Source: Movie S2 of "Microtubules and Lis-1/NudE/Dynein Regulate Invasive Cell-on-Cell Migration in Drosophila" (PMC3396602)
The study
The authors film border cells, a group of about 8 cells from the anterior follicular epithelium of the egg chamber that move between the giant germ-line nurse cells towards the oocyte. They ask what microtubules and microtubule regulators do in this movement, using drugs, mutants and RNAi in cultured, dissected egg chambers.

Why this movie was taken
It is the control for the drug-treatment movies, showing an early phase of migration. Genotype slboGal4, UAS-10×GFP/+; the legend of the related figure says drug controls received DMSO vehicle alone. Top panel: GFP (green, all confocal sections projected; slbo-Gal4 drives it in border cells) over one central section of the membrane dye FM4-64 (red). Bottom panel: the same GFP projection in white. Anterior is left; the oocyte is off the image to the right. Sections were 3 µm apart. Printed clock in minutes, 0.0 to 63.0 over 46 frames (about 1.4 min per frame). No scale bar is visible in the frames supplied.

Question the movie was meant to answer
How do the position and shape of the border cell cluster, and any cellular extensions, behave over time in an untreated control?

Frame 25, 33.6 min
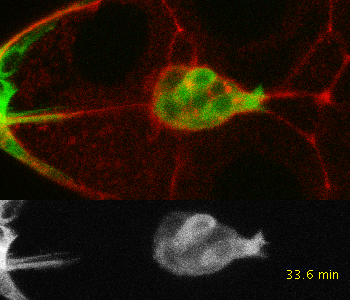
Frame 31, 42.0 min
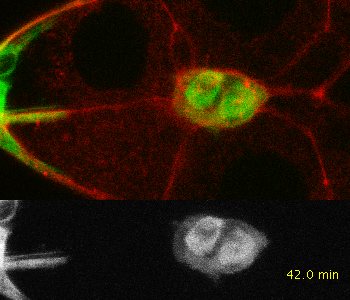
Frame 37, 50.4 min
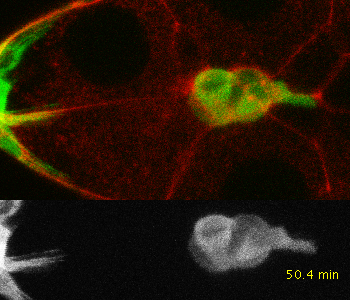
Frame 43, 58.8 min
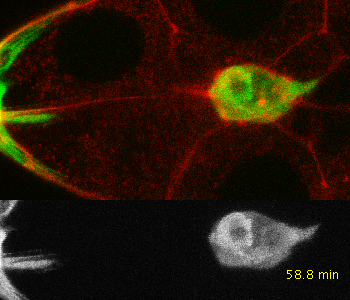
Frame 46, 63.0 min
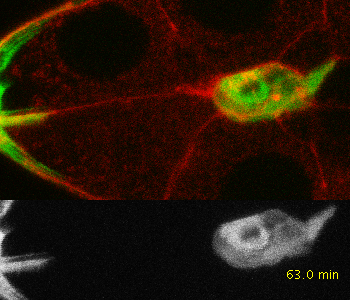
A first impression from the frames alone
The junction reached by the finger comes back as the finger shortens. Seen: the finger reaches the junction at 50.4 min and stays near it to about 53 min. It then shortens while the junction moves toward the cluster, further than neighbouring junctions drift. The cluster body comes forward at the same time. Inference: the fingertip may anchor to nurse-cell membranes and transmit a pulling force. Nurse cells pushing the finger back would look similar, and adhesion and myosin are not labelled.

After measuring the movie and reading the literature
Retracting cell finger and neighbouring cell corner move together
In one event, when the leading finger of a migrating fly border cell cluster reached the point where three large nurse cells meet and then shortened, that point moved back with the fingertip, past where it sat before contact and further than other meeting points nearby, as a grip and pull would do, although force was not measured.

Untested first: nothing here measures force, adhesion or myosin, and no finger was cut. What follows is one firm event in one movie.

Border cells crawl between nurse cells, so their footing is other cells, and one can ask whether the footing moves. In this control it does. By 50.4 min the leading finger reaches the point where three nurse cells meet. Between frames 38 and 41 (4.2 min) the fingertip retracts 19 px while the cluster body edges forward. The junction retreats with it from 319 to 301 px; the value varies by 1-2 px over 15 segmentation settings and agrees with reading by eye. Four of four other junctions move less, 2-6 px, and their largest shift in any comparable window is about 7 px. The observation is confirmed.

Whether the finger pulls is not settled. For it: contact had not pushed the junction back, and it ends well anterior of its earlier position, so rebound fails; the upper membrane of the posterior nurse cell swings about its far end and stays nearly straight, as if taut. Against it: a posterior nurse cell moving into the space would look nearly the same, and 1.4 min frames cannot show which moved first. The red channel is one section and the junction dims as it moves, so some out-of-plane contribution is possible. After frame 41 the junction position is uncertain.

Other movies do not strengthen the case much. Of three contacts that can be scored, one is strong (S2), one weak (S3, nocodazole, 4-5 px, partly before contact) and one shows no return (S5 control, where the tip passes the junction). In S5 the junction approaches the cluster before contact at the same pace whether the finger shortens or lengthens, and in S2 an earlier junction does so too. Junctions moving without a finger is what the first reader named as a refuter. It weakens a general rule; it does not explain the abrupt, tip-matched movement here. S4 and S7 offer no contact to test.

The source paper, in the passages and two figures opened (Fig. 2, Fig. S1), measures extensions and suggests cadherin traction but not junction movement; the other figures were not opened. The nearest paper opened treats traction on nurse cells as supported and models it. Two closely related papers were unavailable, so no priority is claimed. I rate this a real, single, well-measured example consistent with a known idea. Cutting the finger, or fast full-stack membrane imaging, would separate pull, push and focus.

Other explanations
1) The posterior nurse cell pushes forward, shoving the finger back or filling the space it leaves: about 27%. For: same coupling expected; that cell does occupy the space; lower border convex. Against: upper border straight, shift local to the vertex. Frame interval (1.4 min) cannot tell which moved first. 2) Nurse-cell drift or rearrangement toward the cluster, unrelated to the finger: about 10%. For: S5 and S2 first junction move without contact. Against: speed here is about ten times the same junction's earlier drift. 3) Change of focus across an oblique junction edge: about 8%. For: the red blob dims in frames 39-41 and another membrane line fades earlier. Against: four other junctions do not jump, and the shift matches the fingertip in projected GFP. 4) Tracking artefact: excluded for frames 37-41 (15 settings, reading by eye).

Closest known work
Nearest opened: PMC13128136 (2026 model, passages): says earlier studies support border cells generating traction at the nurse-cell interface, and models it; same idea, but no tracked junction dragged by a retracting finger in the passages read. PMC5382290 (passages): protrusions squeeze between nurse cells and contact two or more; no junction movement in the passages read. PMC3396602 (source, passages): suggests cadherin traction; substrate movement not measured. Abstracts only: PMC8547955 (myosin and substrate stiffness), PMC4499882 (cohorts pull on collagen matrix). Not available: PMC4118667 (recalled as the E-cadherin tension study; a lead only) and PMC6743363. Left as new: the measured movement of one nurse-cell junction with a retracting fingertip; pulling by leading extensions is an older idea.

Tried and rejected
Two trackers failed as the junction merged with cluster or branch membrane (a check from frame 41, a check from frame 40); replaced by watershed apex with 15 settings and checked by eye. In S4 (cytochalasin D) the tracker gave a 12 px junction approach; by eye the separation of two junctions is about 34 to 39 px in frames 1-12 without a steady trend, so I judged it a slide along a bright membrane. S4 was also dropped as a "no pull" control: the tip does not reach the junction and the drug acts on nurse cells too. S3, frames 1-7: the first junction shifts about 5 px relative to a neighbour as the finger shortens, then returns, but the tip is some 40 px away, so it is not evidence of gripping. Rebound from an earlier push was rejected because the junction passes its pre-contact position. A claim of lasting, non-elastic displacement was dropped: frames 42-46 are too uncertain.

